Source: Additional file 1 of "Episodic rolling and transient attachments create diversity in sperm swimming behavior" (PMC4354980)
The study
The authors use high-speed imaging of sperm from the cauda epididymis and vas deferens of C57BL/6J mice to record flagellar waveform, head orientation and swimming path together, in media giving resting, activated or hyperactivated motility.

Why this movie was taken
It is the basic example of one free-swimming sperm, whose head position and flagellum were then traced. The cell is in bicarbonate-fortified (activating) medium HSB with BSA, in a shallow chamber (20 µm deep in most recordings). Single-panel, label-free phase contrast, 10x objective; grey levels report light from the cell, not a fluorescent marker. The mouse sperm head is flattened and falciform, so either its right or left 'cheek' can face the chamber bottom. Other sperm can enter the field. About 2 s at 150 frames per s, with a clock in seconds at top left. The caption gives a 2 µm bar, which seems too small for this field; camera and objective suggest roughly 1.2 µm per pixel if not rescaled.

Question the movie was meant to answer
What path does a free-swimming sperm take, and how do its flagellar shape and its head's orientation and brightness behave along the way?

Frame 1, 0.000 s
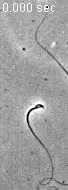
The mouse sperm is a self-propelled cell: a flattened, hooked head carries the DNA, and a long flagellum drives it. In the flagellum, dynein motors slide axonemal microtubule doublets, and alternating activity on opposite sides makes bends that normally travel from head to tip. Mitochondria wrap the midpiece, while glycolysis in the principal piece supplies much of the ATP. In other work, bicarbonate stimulates soluble adenylyl cyclase, and the resulting cAMP and PKA activity speeds the beat. The experiment asks how that beat moves the cell, and whether the head keeps one cheek down or rolls.

At this instant the central sperm holds an S-shaped flagellum, with a strong bend through the thick, dark midpiece region and a gentler opposite bend farther back, as expected if successive bends coexist along the tail. The proximal bend is concave toward the side the hook points to, so it is probably a pro-hook bend. The hook outline is visible, suggesting that a cheek lies roughly parallel to the chamber floor, though which one is unclear. One frame cannot show beating or progress. Another sperm's tail crosses ahead, and looped flagella near this cell's tail tip obscure its end and could touch it.

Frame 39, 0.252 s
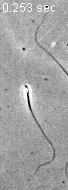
The sperm beats and rolls about its long axis as it swims. The pro-hook bend seen at 0.000 s travels tailward and fades near the tip, as dynein-driven sliding passes along the axoneme. Behind the head a weaker curve away from the hook follows by 0.06 s, probably as opposing dyneins take over, and then flattens. A strong midpiece bend forms next, deepens by about 0.17 s and moves into the distal tail, where it is now.

The hook has changed sides too. It still points to the cell's original side at 0.09 s but to the other by 0.127 s. Between them, at 0.107 s, the front is straight and the head is narrow and brightest, probably edge-on, so the head has turned its opposite cheek down. Relative to the hook, both strong bends are therefore pro-hook. They peak about 0.16 s apart, suggesting roughly 6 beats per second. The head now looks bright again, so another roll may be starting.

The head swings widely but gains little forward distance. The looped neighbours have moved off and the tail tip is free, so contact was not lasting. The sperm ahead hardly moves.

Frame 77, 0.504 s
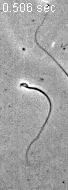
The sperm completes one beat and is deep into the next, turning its head over before each, which confirms the roll suspected at 0.252 s. By 0.292 s the hook and a new midpiece bend face the same side. That pro-hook bend deepens until about 0.33 s, then travels to the distal tail by 0.42 s. As it leaves, the neck and midpiece curve weakly the other way, away from the hook, near 0.39 s and then straighten. By 0.46 s the hook faces the other way and the next midpiece bend forms on that side, so it too is pro-hook and is now strong.

Strong bends come about 0.16 s apart, roughly 6 per second, and face alternate sides, so the cell regains the same posture only after two half-turns, about 0.32 s. The half-turns could be one continuous rotation or a back-and-forth rock. The head is brightest near 0.43 s, midway between cheeks, probably because it is near edge-on.

Dynein activity is probably stronger on one side of the axoneme. Rolling alternates the direction of that one-sided push, so the head zigzags while the cell gains a little under a tenth of its length per beat, rather than circling.

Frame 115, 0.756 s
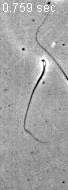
The sperm completes one more beat and half-turn, then makes the next half-turn, so beating and rolling remain coupled. After the last pro-hook bend moves tailward, the midpiece curves weakly away from the hook near 0.544 s while the same cheek is still down. That curve flattens, and near 0.577 s the front is straight and the head bright, probably edge-on. By 0.593 s the opposite cheek faces down, and a pro-hook bend then builds, turning the front by over 100° at about 0.65 s. The bend travels about three-quarters of the way along the tail by now, sharpening in the thin distal part, which is probably more flexible because its dense fibres taper.

The sequence repeats with sides swapped: a weak anti-hook curve near 0.71 s, a straight front and brightest head near 0.75 s, then the other cheek with a shallow new pro-hook bend. Thus each strong bend starts just after the edge-on phase, with opposing dynein sliding probably subsiding before it. Full rotation versus rocking remains unresolved.

Over this beat the head shifts sideways more than forward, and the cell gains a little under a tenth of its length. It approaches the other sperm's tail without clear contact.

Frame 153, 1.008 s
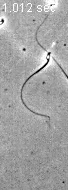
The sperm completes another beat and half-turn. One strong pro-hook bend peaks in the midpiece at about 0.80 s; its mirror-image successor peaks at 0.967 s, again about 0.16 s later. Between them the head is narrow and brightest near 0.90 s, probably edge-on, and the hook has changed sides by 0.922 s.

The cell surges and recoils within each beat: its head slips back as the midpiece bends, then thrusts forward as that bend moves tailward and the front straightens. The net gain is a little under a tenth of its length per beat.

The weaker half of the beat again comes before the roll. At 0.842 s and now, the neck already curves away from the hook while the same cheek stays down, probably because opposing dyneins have taken over there. The earlier of these curves bent the front only about a third as much as the pro-hook bends and had flattened by the time the head turned over. Rotation versus rocking is still open.

The head now overlaps the other sperm's tail, which is not visibly displaced, so it may pass at another depth. Two more sperm enter ahead.

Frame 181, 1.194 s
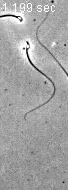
The sperm completes another beat and half-turn, ending almost as a mirror image of its previous posture. By the on-screen clock, the neck bend is still weakly anti-hook at 1.046 s. At 1.072 s the front half looks straight and the head is bright, probably near edge-on. By 1.092 s the hook has changed sides, and by 1.106 s a strong pro-hook bend occupies the midpiece. The roll is therefore brief, and the same cheek then stays down until at least 1.199 s.

The bend peaks near 1.139 s, drawing the head back and sideways, then travels tailward as the head moves forward again. A weak anti-hook curve has already returned at the neck.

The straight phase suggests that the anti-hook curve fades and a separate pro-hook bend replaces it, although a bend viewed edge-on would also look straight.

The head clears the neighbour's tail, which shifts by only about 2% of a cell length while the head passes, so any contact is light. Another sperm that has entered ahead also goes narrow and bright near 1.18 s and then shows its hook on the other side, so it rolls too.

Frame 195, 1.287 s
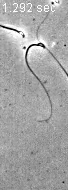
The sperm flips its head in a brief step, then bends the midpiece while the new cheek stays down. By the on-screen clock, the old cheek still faces down at 1.212 s. The head is narrow and bright, probably edge-on, at 1.232 s, and the hook points the other way by 1.245 s. One turnover thus takes about 0.03 s of a roughly 0.16 s cycle, so rolling is stepwise; its sense remains unclear.

The front straightens during the flip, then a pro-hook bend deepens until 1.292 s, swinging the head sideways across the neighbour's tail without visibly displacing it. Meanwhile the previous bend moves into the thin distal tail. The straight phase again fits replacement of the anti-hook curve, or a bend seen edge-on.

A neighbouring sperm keeps one cheek down while its neck bends anti-hook, then straightens as its head brightens at 1.292 s. It probably uses the same cycle, out of phase with this cell.

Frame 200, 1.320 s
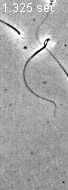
The sperm is in the thrust phase of its beat: the midpiece straightens as the pro-hook bend passes tailward, swinging the head forward through roughly a right angle. By the on-screen clock, the bend moves about a fifth of the tail's length between 1.292 and 1.325 s, becoming broader as it enters the principal piece. Dynein-driven sliding has probably switched off near the neck while continuing farther back.

The hook stays on the same side of the cell, so the same cheek remains down. By 1.319 s the neck curves away from the hook, and by 1.325 s this anti-hook curve is clear, so it develops before any new roll.

The distal tail uncurls abruptly by 1.312 s, and its thin tip then trails as a sharp kink while the tail ahead sweeps sideways. This kink is mainly the end of the previous travelling bend, which has now run almost to the tip; fluid drag on the flexible end probably sharpens it.

The neighbour loses its visible hook and stays bright, probably still near edge-on, without yet showing its other cheek.

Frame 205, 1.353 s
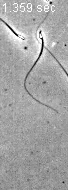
The sperm carries its thrust phase into setting up the next turnover. By the on-screen clock, the anti-hook curve, confined to the neck at 1.325 s, spreads back through most of the midpiece by 1.359 s, turning the head by roughly 50° and carrying it forward by almost a tenth of the cell's length. Sliding on the opposite side of the axoneme probably now dominates there. Meanwhile the older pro-hook bend moves down the principal piece and tightens, so two opposite bends coexist.

The hook stays on its original side until at least 1.339 s, then becomes less distinct as the head narrows. A roll may be starting, but the other cheek is not yet clear.

The distal kink shifts tailward and leaves the tip by 1.359 s, as expected for the end of the previous travelling bend.

The neighbour's head stays narrow and bright, with only a faint outline and no readable hook. It has now been near edge-on far longer than this cell takes for a whole flip, so its turnover is slower and not yet complete.

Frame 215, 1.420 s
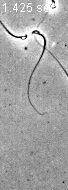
The sperm completes the suspected turnover and starts its next strong beat. By the on-screen clock, the anti-hook curve flattens by 1.372 s, and at 1.379 s the midpiece is straight and the head bright, probably edge-on. By 1.392 s the hook points the other way. The midpiece then bends toward the hook, deepening through 1.425 s and swinging the head sideways by more than a right angle as forward advance stops. Dynein-driven sliding has probably restarted near the neck on the stronger side. The last edge-on phase was at 1.232 s, so this half-turn came about 0.15 s later. The older opposite bend runs into the distal tail and ends as a hooked tip.

The neighbour's head stays bright until its midpiece is straight near 1.405 s, when it is brightest. By 1.425 s a clear hook appears with a pro-hook bend, so it finishes its turnover in the same sequence as this cell. Its previous turnover was near 1.18 s, however, so it takes about 0.22 s between half-turns and is not locked to this cell's rhythm. The heads converge without visible contact.

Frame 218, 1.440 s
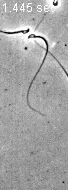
The sperm passes from building its pro-hook bend to moving it tailward. The bend stays deep, but by 1.445 s on the clock the neck has straightened and the tightest curve lies farther back along the midpiece. Sliding near the neck is probably easing as the active region moves on. The head, still on the same cheek, is drawn back and sideways but barely turns compared with its last swing, so this is roughly the recoil end of the beat, before thrust. No anti-hook neck curve has appeared yet.

The older opposite bend moves about a tenth of the tail's length down the principal piece and sharpens, while the hooked tip beyond it uncurls.

The neighbour keeps its hook side but its pro-hook bend flattens, carrying its head forward past this one without visible contact. It straightens before the central cell does although it turned over later, so the two probably beat independently.

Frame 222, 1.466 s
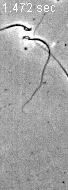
The sperm begins its thrust phase as the pro-hook bend leaves the front of the midpiece. By the on-screen clock, the tightest curvature moves farther tailward and the bend opens between 1.445 and 1.472 s, pushing the head forward along its own axis but mainly across the swimming path. A slight anti-hook deflection appears at the neck from 1.459 s, while the hook still points to the same side. This is probably where opposing sliding is beginning to build, well before any roll.

The older opposite bend runs out to the tip and tightens into a small hook. The mid-principal piece sweeps sideways and gains a mild extra curve in the pro-hook direction, ahead of the main bend. Drag on the flexible tail or local sliding could produce it.

The neighbour keeps its hook side while a clear anti-hook bend spreads through its midpiece, repeating the pre-turnover sequence. It is now ahead of the central cell, further supporting independent beating, and the heads pass without visible contact.

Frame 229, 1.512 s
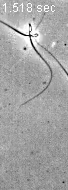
The sperm completes its thrust and reaches the posture that preceded earlier turnovers. By the on-screen clock, the slight anti-hook deflection at the neck spreads through the midpiece between 1.472 and 1.518 s, turning the head by about a right angle, mostly by 1.505 s, and carrying it forward. Opposing dynein-driven sliding probably dominates there now. The hook appears to stay on the same side, so no roll has begun, although past spacing predicts one near 1.53 s.

The pro-hook bend moves almost a fifth of the tail's length into the principal piece. It absorbs the extra curve ahead of it into one broad arc by 1.492 s, so that curve was probably part of the advancing bend. The older tip hook disappears.

The neighbour's midpiece straightens, its head looks nearly edge-on at 1.505 s, and its curvature then reverses. Its hook is too unclear to confirm a turnover. The cells now cross at their necks; contact is possible, but neither visibly stalls.

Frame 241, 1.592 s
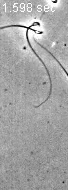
The sperm makes the predicted turnover, then starts its next strong bend. By the on-screen clock, the anti-hook curve fades by 1.532 s. At 1.545 s the midpiece is nearly straight and the head narrow and bright, probably edge-on, about 0.17 s after the last such phase. By 1.558 s the hook shows on the opposite side. Neck curvature resumes only afterward, toward the hook, and deepens through 1.598 s, so the strong-side dyneins have probably re-engaged as the roll ended. This again favours replacement of the anti-hook curve by a pro-hook bend.

Forward advance stops near 1.558 s; the head then swings sideways by about 70° and slips back, beginning recoil. Meanwhile the older bend runs into the distal tail and spreads into a broad arc with a curled tip.

The neighbour's midpiece curve moves tailward as an opposite one forms at its front, but its hook side is uncertain. Both cells keep beating at the crossing, so any contact is not blocking them.

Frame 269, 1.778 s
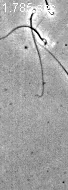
The sperm completes recoil and thrust, then appears to start a turnover without finishing it. By the on-screen clock, the pro-hook bend swings the head farther sideways by 1.632 s, then passes tailward. By 1.692 s the midpiece has curved strongly the opposite way, turning the head by roughly a right angle or more, probably as opposing dynein sliding takes over. This anti-hook bend then runs to the tip by 1.785 s, leaving the midpiece nearly straight at 1.753 s.

Past timing put a turnover near 1.71 s, but the hook can still be read on its old side until about 1.72 s. From about 1.745 to 1.778 s the head, partly under the clock, is bright and loses its outline, as in earlier edge-on phases. By 1.785 s its outline returns with the hook apparently on the same side, and the front curves toward the same side as at 1.598 s. The head probably tilted toward edge-on and fell back, so the expected half-turn and mirror-image bend did not occur; two rapid half-turns are possible but less likely.

The head gains over a tenth of the cell's length. The neighbour straightens with a bright head by 1.725 s, then forms a pro-hook bend by 1.785 s. Both slide past the crossing, so they are not stuck together.

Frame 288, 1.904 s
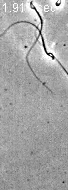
The sperm builds another strong bend and passes into thrust without having changed cheeks since the last one. By the on-screen clock, the midpiece bend deepens until about 1.82 s, turning the head sideways and drawing it back. It is on the same side as the bend near 1.63 s, about 0.19 s earlier, whereas earlier strong bends alternated sides. The hook is readable from about 1.81 to 1.84 s and faces the bend's concave side, as at 1.60 s, so the bend is pro-hook and the same cheek is down. The simplest reading is that the last half-turn was abandoned.

The bend then runs into the principal piece as the midpiece straightens by 1.871 s and curves oppositely by 1.911 s, driving the head forward, probably as opposing dynein sliding takes over. The hook still appears on the same side, so this curve is anti-hook.

The neighbour goes from pro-hook to anti-hook at 1.825 s and back to a deep pro-hook bend by 1.891 s, with its hook side apparently unchanged. Beating therefore need not bring a turnover each time. Crossing tails might hinder rolling, but contact is unproven.

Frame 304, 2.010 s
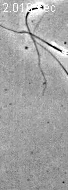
The sperm finishes its thrust, then forms a third successive strong bend on the same side. By the on-screen clock, the reverse bend leaves the midpiece and the head surges forward until about 1.94 s. From 1.96 s the front curves back the other way, deepening through 2.02 s, turning the head by roughly a right angle and drawing it back slightly. The strong-side dyneins have probably re-engaged; the last peak was 0.2 s ago, so beating is slower than the earlier spacing of about 0.16 s. The hook is hard to read beneath the clock, but repeated same-side bends still favour beating without half-turns.

Meanwhile, the reverse bend travels down the principal piece and tightens into a small kink near the tip.

The neighbour swings its head across, then keeps its midpiece almost straight and its head bright from 1.96 s, perhaps edge-on in a slow turnover. Three tails now cross at nearly one point, which shifts sideways as the central tail sweeps. This makes contact more plausible, but does not prove it.

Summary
The sperm swims by passing dynein-driven bends from midpiece to tail tip. Until about 1.6 s, a strong pro-hook bend forms about every 0.16 s, roughly 6 beats per second, turning the front of the tail by about 100°. It draws the head sideways and back. As it travels tailward, a weaker anti-hook curve (roughly 30 to 55°) spreads from the neck and the head moves forward. That curve fades, the midpiece straightens, and the head flips to its other cheek (edge-on near 0.11, 0.26, 0.43, 0.58, 0.75, 0.90, 1.07, 1.23, 1.38 and 1.55 s). The next pro-hook bend therefore points the opposite way, so the one-sided pushes alternate and largely cancel. The whole left-right posture repeats only every 0.32 s.

From about 1.6 s, with tails crossing, strong bends near 1.63, 1.82 and 2.02 s all fall on the same side, about 0.2 s apart. The head goes bright near 1.75 to 1.78 s, then apparently shows the same cheek again, as if a half-turn were abandoned. The cell still advances. Over 2 s it gains about one body length, or roughly 60 µm/s if a mouse sperm is about 120 µm long. Stronger dynein activity on one side is inferred.

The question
The movie answers most of this. The path is clear: the head zigzags widely, surging and recoiling, along a nearly straight net course (compare 0.000, 1.008 and 2.010 s). Flagellar shape is also clear: large pro-hook bends alternate with shallower anti-hook ones, and opposite bends coexist along the tail (0.000, 1.353 and 1.512 s).

Orientation is clear until about 1.6 s: the hook changes sides once per beat, and the head is narrow and brightest between cheeks (0.107, 1.232, 1.379 and 1.545 s). Brightness is therefore a useful but indirect sign of an edge-on head. The study's tethered-cell movie supports this, because its head also brightens just as its stated orientation changes from left to right cheek down. There, a hook on the cell's right means left cheek down; if both movies are displayed alike, this cell starts and ends left cheek down. The sense of each half-turn cannot be seen here. In other free-swimming mouse sperm, clockwise and counterclockwise half-turns alternate, so the head rocks rather than spins [PMC6023239].

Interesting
1. Rolling is separable from beating. The central cell keeps its cheek near the crossing, and a neighbour beats with its hook side unchanged. Elsewhere, non-rolling mouse sperm also beat, but swim in circles [PMC6023239]. Here the change may be too brief to curve the path. Tail contact could block the roll, or rolling could be intermittent. Confidence is fairly high for the missing half-turns, low for the cause. Compare isolated and crossing sperm, and chambers of different depth, with 3D imaging.

2. The roll is a brief step. One flip takes about 0.03 s, while the midpiece is straight, and the same cheek then stays down for most of the beat. Sideways bending near the chamber floor could hold the flat head down, or torque stored in an elastic part of the flagellum, as proposed for alternating rolls [PMC6023239], could be released in pulses. Confidence is high for the timing, low for the mechanism. Test cells far from surfaces and in viscous medium.

3. Beat spacing lengthens from about 0.16 to 0.2 s once turnovers cease. Contact drag, or loss of a mechanical link between roll and bend initiation, could slow it. The tethered cell, which keeps one cheek down for seconds, beats about every 0.12 s, so not rolling does not by itself make a beat slow; its attachment and medium may differ. Confidence is low, with only three late beats. Trap heads to prevent rolling and measure beat rate.

